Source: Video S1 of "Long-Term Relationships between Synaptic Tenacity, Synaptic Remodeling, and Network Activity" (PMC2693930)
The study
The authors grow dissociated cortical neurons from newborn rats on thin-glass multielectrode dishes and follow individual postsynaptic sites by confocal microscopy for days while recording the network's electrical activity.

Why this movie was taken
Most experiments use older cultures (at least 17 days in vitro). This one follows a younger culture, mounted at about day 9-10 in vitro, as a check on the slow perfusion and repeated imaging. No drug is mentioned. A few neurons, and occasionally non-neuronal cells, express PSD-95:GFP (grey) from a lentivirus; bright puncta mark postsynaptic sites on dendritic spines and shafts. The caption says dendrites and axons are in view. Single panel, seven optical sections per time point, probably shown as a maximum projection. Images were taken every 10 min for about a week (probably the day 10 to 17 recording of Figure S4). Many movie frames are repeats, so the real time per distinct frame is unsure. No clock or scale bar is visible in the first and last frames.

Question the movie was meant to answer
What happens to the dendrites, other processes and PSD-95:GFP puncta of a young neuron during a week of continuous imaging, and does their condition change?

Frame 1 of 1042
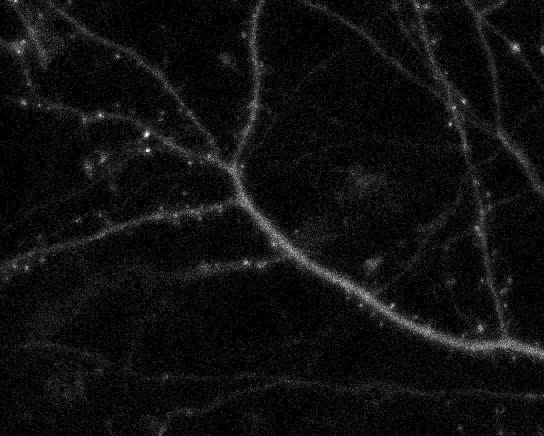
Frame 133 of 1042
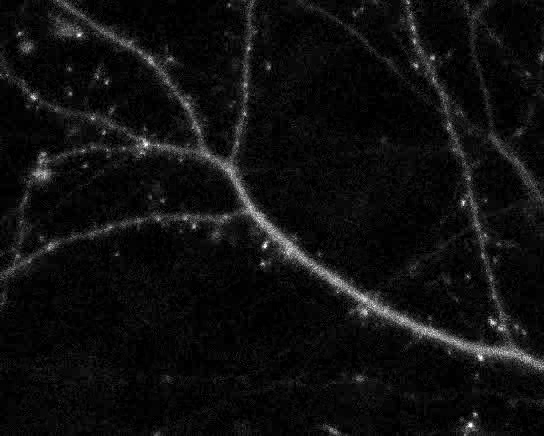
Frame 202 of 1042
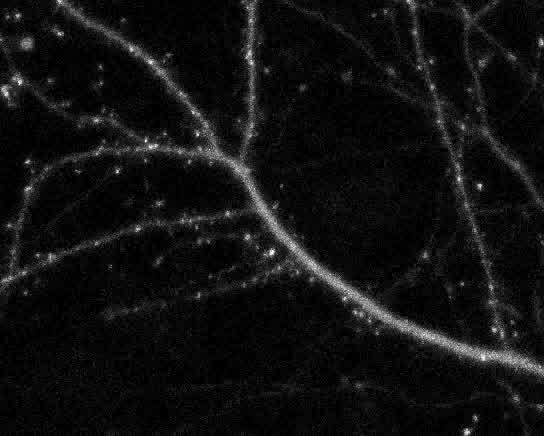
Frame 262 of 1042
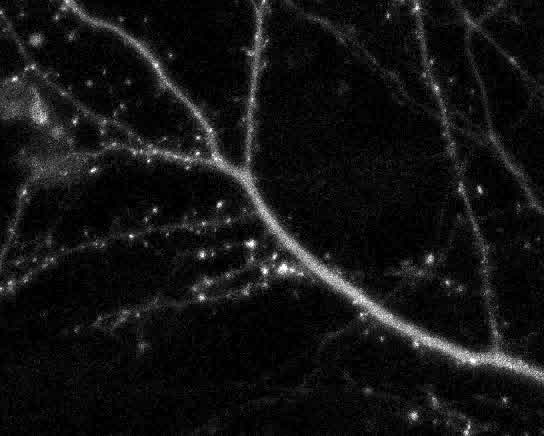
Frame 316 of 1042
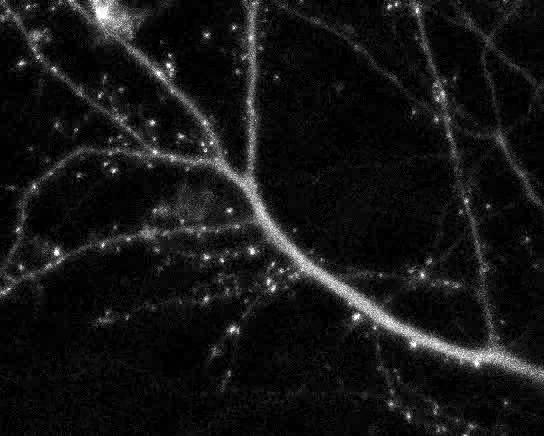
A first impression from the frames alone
A new side branch takes over as the main path while the original shaft becomes the thin one. Seen: in frames 1 and 30 the left daughter's visible continuation is the shaft that carries the brightest puncta up and outward, and the future arch is only a faint process beside those puncta. By frames 119-133 the arch is the smoother, more continuous extension of the left daughter, and the old shaft meets it like a thin side branch. The old shaft is wavy by frame 238 and faint and interrupted in several frames after 652. The notes treated the thin neighbour as a separate dendrite touching the left daughter, but in frame 1 it appears to be the parent shaft. Inference: sibling branches may compete for microtubules, membrane or transport, so the younger one can win, with the bright synaptic site at the new fork. Persistence of the losing shaft argues against simple retraction. Alternative: two unrelated dendrites cross here and focus decides which one looks continuous.

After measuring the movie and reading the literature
A new dendrite branch comes to rival its parent
In one event in one cell, a side branch that sprouted from a young rat dendrite during the movie became about as bright as its parent's outer shaft, and somewhat brighter by most but not all measures, while the parent shaft bent out of line, stayed in place and later brightened again.

Growing dendrites send out many short-lived processes and keep a few. The first reader proposed more: that a young side branch replaced its parent as the main path. What can be kept is one event in one cell. Of four lasting side branches in the field, only this one rivals its parent, and the other movies offer no images for a repeat. The decisive tests, z-sections and a cytoplasmic fill, cannot be run on this projection.

At the start, the left daughter continues as one unbroken shaft through the brightest puncta. The arch is absent: its band reads 3.7 grey levels against 4.8 in an empty strip. The faint processes near the puncta are other outgrowths that come and go. A new process appears at about frames 51-57 and reaches the left image edge by frame 65, roughly 7 to 9 hours in if a file frame is about 8.3 minutes.

The arch then catches up. Along traced paths the old shaft and arch read 27.2 and 27.9 in frames 101-133, and 26.6 and 37.0 in frames 135-225. A second measurement without tracing was less favourable: the arch led in 63-83% of frames 135-225 by peak brightness but in only 37-61% by summed brightness, and the old shaft still led before frame 133. Parity is solid; the overtaking is modest and depends on the measure. Alignment did change: the old shaft went from nearly straight to bent by 20-30 degrees. Its width did not change, so 'thin' should read 'dim'.

Several results speak against a winner and a loser. The old shaft's lag is not unique, since the vertical branch also stayed level. The bend may begin before arch signal rises, though by no more than the jitter. The shafts' short-term changes are positively correlated, and on days 2-3 the old shaft is back at 45.0 beside 50.7. Defocus of the old shaft may contribute.

The best-supported account is exploratory branching with one stabilised branch, plus realignment of the stem. Competition between siblings is untested in mechanism and stands at about one in five.

The paper says that new branches were added, and Figure S4A prints this field before and after, uncommented. The nearest paper I opened, PMC10630926, describes trial-and-error branching over hours. What remains new is a single instance of a late branch reaching parity with a parent shaft that is kept.

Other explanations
1. Resource competition between siblings (first reader). Needs opposed changes and a material readout (microtubules, membrane); the second cannot be tested here. For: old/common stem fell from 0.81 to 0.53 as the arch rose. Against: the old shaft was brightest (41.1) in the window in which the arch sprouted and fell about 4-6 h later; after removing slow trends the two shafts move together (r = 0.31 in frames 61-225, 0.37 in 115-225, 0.22 in 265-601), though shared focus noise could hide a negative link; the old shaft recovered to 45.0 beside an arch at 50.7. Probability 0.2.
2. The old shaft left the focal range. Needs z-sections, not available. For: distal old shaft hazy around frames 103-133, measured width about 12 px near frames 185 and 240-265; a wider search narrows the arch's lead. Against: a sharpness index did not fall (1.0-1.2 early, mostly 1.2-1.5 in frames 113-133), though puncta weigh on it; the glass surface was re-found before each stack. Probability 0.3 as a contributor, 0.1 as the whole cause.
3. Two unrelated dendrites crossing. For: projection only. Against: the arch is absent, then extends outward from the parent, and the join persists. Probability 0.07.
4. Realignment by fork movement. For: stem rotation and early bend. Does not explain the intensity lag; compatible with the best explanation.
5. Tracing artefact. Hand-set guides were used. The re-measurement keeps parity but not a uniform excess. Probability 0.3 that the excess, as opposed to parity, is mainly a matter of measure.
6. Bleaching or display scaling. Against: the other shafts held level or brightened up to frame 133; saturated pixels below 0.1% in sampled frames.

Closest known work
Nearest opened paper: PMC10630926, hourly in vivo imaging of neonatal mouse cortical dendrites. Same: branches emerge and vanish by rapid trial and error; about half of newly emerged tips are gone by the next session. Differs: 8 h, and no parent/daughter shaft comparison in the passages read. Left as new here: one example in which a new branch reaches parity with its parent's outer shaft and takes over the straight line, the parent end being kept.
PMC8363002 (opened): rat cortical neurons at 5-9 days in vitro, 4 h movies, branches stabilised or pruned; no rank reversal in the passages read.
PMC3911915 (opened): tubulin competition model in which growth of one branch makes siblings retract; here the sibling persists and recovers.
PMC2693930 (source, opened): same cell; before/after printed in S4A.
Not opened, openings only: PMC3240471 (competition model), PMC2573934 (structural homeostasis in fly dendrites), PMC3402441 (cortical cultures on electrode arrays, cholinergic tone).
The search covered titles and abstracts only and found no description of this rank change.

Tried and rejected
Thinning of the old shaft: no width change beyond scatter. Push-pull between siblings: correlation positive, not negative. Arch already present in frames 1-30: rejected. Permanent reversal: rejected, near parity in frames 303-501. A clear reversal by frames 119-133: path tracing gives it, the re-measurement does not. An old shaft unique in not brightening: rejected, the vertical branch did not brighten either. Generality within the movie: 0 of 3 other lasting branches rival their parent. Intensity tracing stopped at frame 601 because puncta crowd the shafts. Replication in S2/S3: impossible (a check and caption).

